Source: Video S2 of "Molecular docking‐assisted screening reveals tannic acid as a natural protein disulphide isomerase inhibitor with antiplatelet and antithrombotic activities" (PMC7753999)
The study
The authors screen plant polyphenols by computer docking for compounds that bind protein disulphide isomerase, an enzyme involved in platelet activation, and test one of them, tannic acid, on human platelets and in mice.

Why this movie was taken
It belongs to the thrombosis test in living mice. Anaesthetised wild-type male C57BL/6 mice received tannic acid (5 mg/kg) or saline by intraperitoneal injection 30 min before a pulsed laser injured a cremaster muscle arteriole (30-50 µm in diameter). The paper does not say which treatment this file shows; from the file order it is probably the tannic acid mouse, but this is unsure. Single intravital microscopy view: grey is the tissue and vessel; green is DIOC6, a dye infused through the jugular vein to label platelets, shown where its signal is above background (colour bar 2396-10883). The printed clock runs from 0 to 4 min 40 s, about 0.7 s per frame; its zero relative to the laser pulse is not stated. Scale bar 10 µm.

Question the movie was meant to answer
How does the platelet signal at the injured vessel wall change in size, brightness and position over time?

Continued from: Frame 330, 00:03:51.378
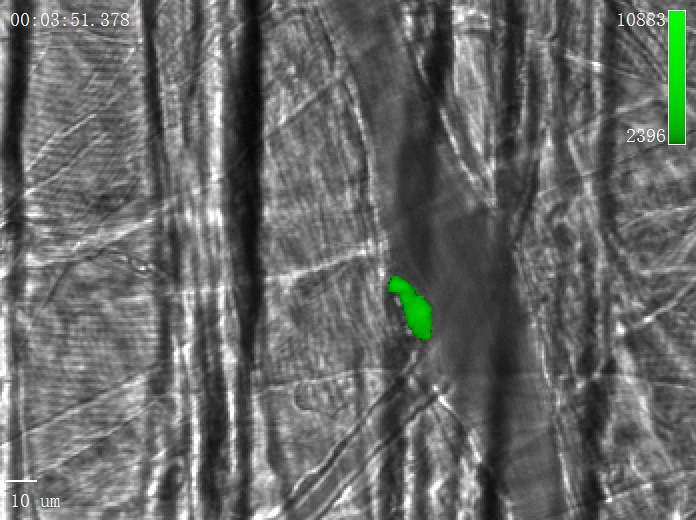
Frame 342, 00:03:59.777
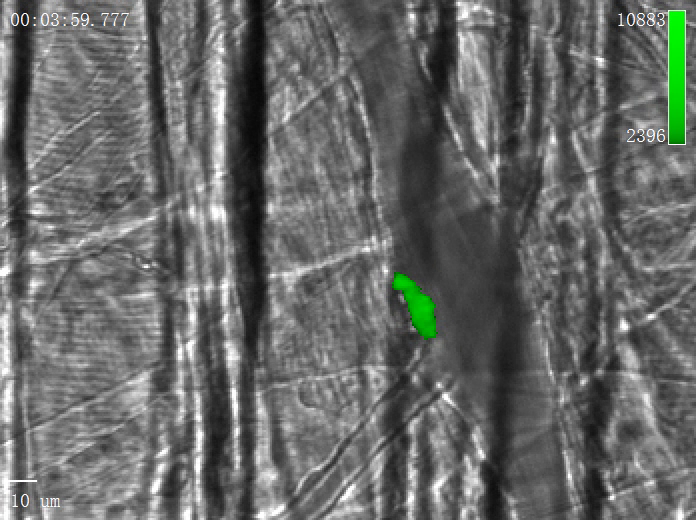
The thrombus keeps its outline but thins slightly, so platelet loss is probably a little ahead of capture over these 8.4 s. Its length stays at 24-25 µm; the lumen-facing side and presumed downstream tip change contour by less than one platelet's width, within the flicker seen between neighbouring moments. The DIOC6 signal of its body, however, falls by about 15% above threshold, while the narrow end stays as bright. Bleaching or a general loss of focus should have dimmed both, so some platelets have probably left the depth of the mass.

The pause in the second regression, which has now lasted almost 30 s, is therefore a pause of the outline rather than a complete balance. The loosely held outer platelets have probably mostly been shed, leaving cells bonded firmly enough by αIIbβ3–fibrinogen links, perhaps with fibrin, to resist most of the present shear. The near-balance around 2 min to 2 min 20 s lasted about as long before slow loss resumed, so this pause does not prove lasting stability.

The aggregate drifts nearly 2 µm, mainly in the second half, but wall and muscle move equally, so adhesion at the narrow end holds. The treatment remains unidentified.

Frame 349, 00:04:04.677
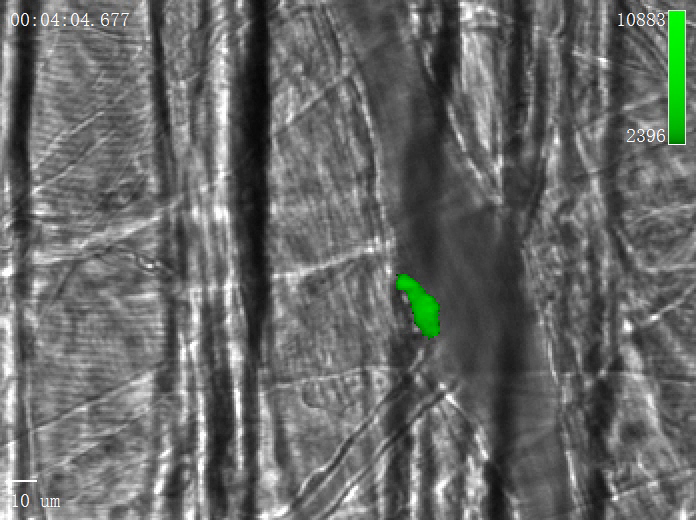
The thrombus remains in near-balance, with no clear net gain or loss of platelets over these 4.9 s. It keeps its length of about 24 µm to within 1 µm, and its interior DIOC6 signal is about as bright. The presumed downstream tip is a little rounder and the lumen-facing side beside it slightly fuller, but both differ by less than one platelet's width. Tethered surface cells flexing with the pulse, or signal flickering around the display threshold, could account for this, so it is not evidence of renewed capture.

The aggregate shifts by just under 1 µm, and the vessel wall and nearby fibres move with it, so the narrow end is still anchored at the injury. The pause in the second regression now exceeds 30 s, which modestly strengthens the idea that the remaining platelets are bonded firmly enough for the present shear, though slow one-for-one exchange remains possible. The treatment stays unidentified.

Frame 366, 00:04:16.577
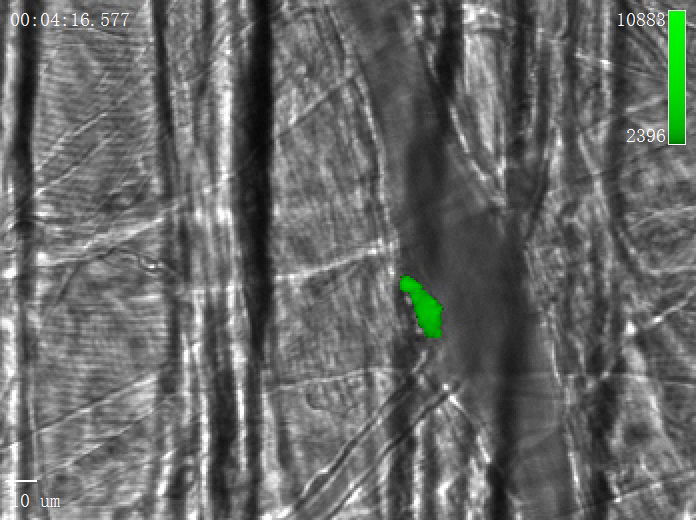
The thrombus keeps its outline, with at most a slight net loss of platelets over these 11.9 s. It remains about 24 µm long and about as deep, while the DIOC6 signal of its body falls by nearly a tenth above threshold and that of the narrow end does not. The mid-length shoulder and presumed downstream tip are angular again, reversing the slight rounding of the last note, so that was surface flexing or threshold flicker rather than capture.

At about 4 min 9 s the whole tissue blurs for a single frame, probably as breathing or a muscle twitch moves it. The aggregate keeps its outline afterwards, and its net shift of just over 1 µm is shared by the wall and fibres, so adhesion at the injury holds.

The outline has now been nearly stable for about 45 s, roughly twice the earlier balance near 2 min. The remaining platelets are therefore probably bonded better than the outer layers already shed, although the mass still seems to be thinning slowly. The treatment stays unidentified.

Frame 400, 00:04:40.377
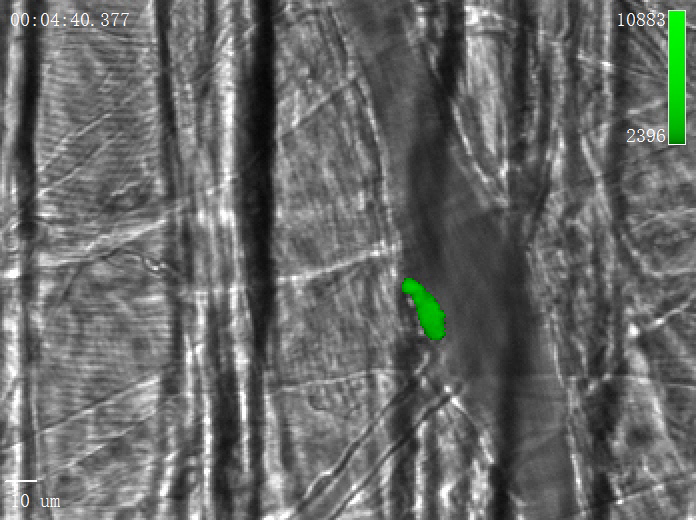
The thrombus ends the movie small and firmly attached, its outline nearly stable over these 23.8 s while its body still thins a little. It is about 23-24 µm long, and the body's DIOC6 signal falls by almost a further tenth above threshold. The angular mid-length shoulder recedes by roughly 1 µm while the presumed downstream end becomes rounder, so the surface is smoother. Each change is under one platelet's width: flow has probably rearranged surface cells, though slight tilt could look similar. The small displacement is shared by the wall and fibres, so adhesion holds.

The narrow end, the dimmest part when the thrombus was largest, is now its brightest. Bleaching cannot explain opposite trends within one aggregate; platelets there have probably packed more tightly and stayed, though a small change of focal plane may contribute.

The outline has changed little for about 70 s, favouring a well-bonded remnant over continuing collapse. Overall, platelets accumulated within 30 s, were lost over the next 50 s, partly returned, then declined slowly, at no point blocking the lumen, while the arteriole itself constricted from about 44 to 27 µm upstream of the thrombus. Weakened integrin bonding or fibrin support under tannic acid could produce this course, but so could altered flow, and thrombi commonly grow, shrink and stabilise without a drug (PMC13004377), so one movie cannot identify the treatment.

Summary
Laser injury makes the arteriole wall adhesive. In other laser-injury studies, thrombin, ADP and thromboxane activate arriving platelets, αIIbβ3 bonds them through fibrinogen, and secreted protein disulphide isomerase is needed for platelet accumulation and fibrin formation (PMC5321760). Thrombus size reflects platelet capture minus loss to flow.

Here, capture dominates first: a cluster about 12 µm long at time 0 merges with a nearby speck to form a large, bright aggregate by 10 s, peaking at roughly 20-30 s. Loss then dominates until about 75-80 s, halving the area in the last 35 s alone. Small clumps appear to break from the presumed downstream tip. Between about 92 and 115 s the aggregate thickens and brightens again, probably by renewed capture. A fluctuating, near-balanced period to 2 min 20 s gives way to stepwise slimming until about 3 min 15 s; afterwards the outline changes little while the body keeps dimming. The arteriole constricts throughout, mostly in the first minute. The thrombus never blocks the lumen and stays anchored. Fewer or weaker platelet bonds, or altered flow, could explain this course; the movie tests no molecule.

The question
The movie answers the descriptive question clearly for size and position, and largely for brightness. The signal grows from about 12 µm long (0 s) to just over 40 µm (10 s), peaks near 590 µm² at about 25 s, falls to about 215 µm² (79.8 s), regrows to about 265 µm² and 30 µm long (1 min 54.8 s), then declines to a slender remnant of about 145 µm² and 23-24 µm (4 min 40 s). It stays on one wall; its sideways shifts are shared by the tissue. The body brightens, dims, rebrightens and ends dim, while the narrow end slowly brightens, so bleaching alone cannot explain the dimming; focus and mixed depth still limit the reading. Whether tannic acid caused this course is not answered: the treatment is unconfirmed. The paper's other movie, also without a stated treatment here, shows a larger thrombus peaking later, at about 75 s, and then regressing too, so regression alone does not mark the drug. Non-occlusive thrombi generally grow, shrink and stabilise (PMC13004377).

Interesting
1. The arteriole constricts. Both walls move inward, and the lumen upstream of the thrombus narrows from about 44 to 33 µm in the first minute and to about 27 µm by the end; downstream it narrows from about 42 to 30 µm. Neighbouring fibres stay in place and in focus, so confidence is high. Smooth muscle may be responding to thromboxane, serotonin or the injury itself. The fast phase overlaps the switch from growth to loss, so changed shear is a rival to weak bonding; the other movie shows no comparable narrowing. Measuring blood velocity, with and without a thromboxane-receptor blocker, would test this.

2. The narrow end, near the initially faint speck, persists and becomes the brightest part, while the side nearer the larger first cluster repeatedly loses platelets. Local thrombin, fibrin or tighter packing could explain this. The pattern is clear, the cause a guess; imaging fibrin and P-selectin together would test it.

3. Regrowth after 92 s suggests that the surface remained adhesive, and brief specks on the wall beyond the narrow end suggest that platelets still touched it. Confidence is moderate, because existing platelets may have folded back. Infusing a second platelet label at about 80 s would show whether newcomers arrive.

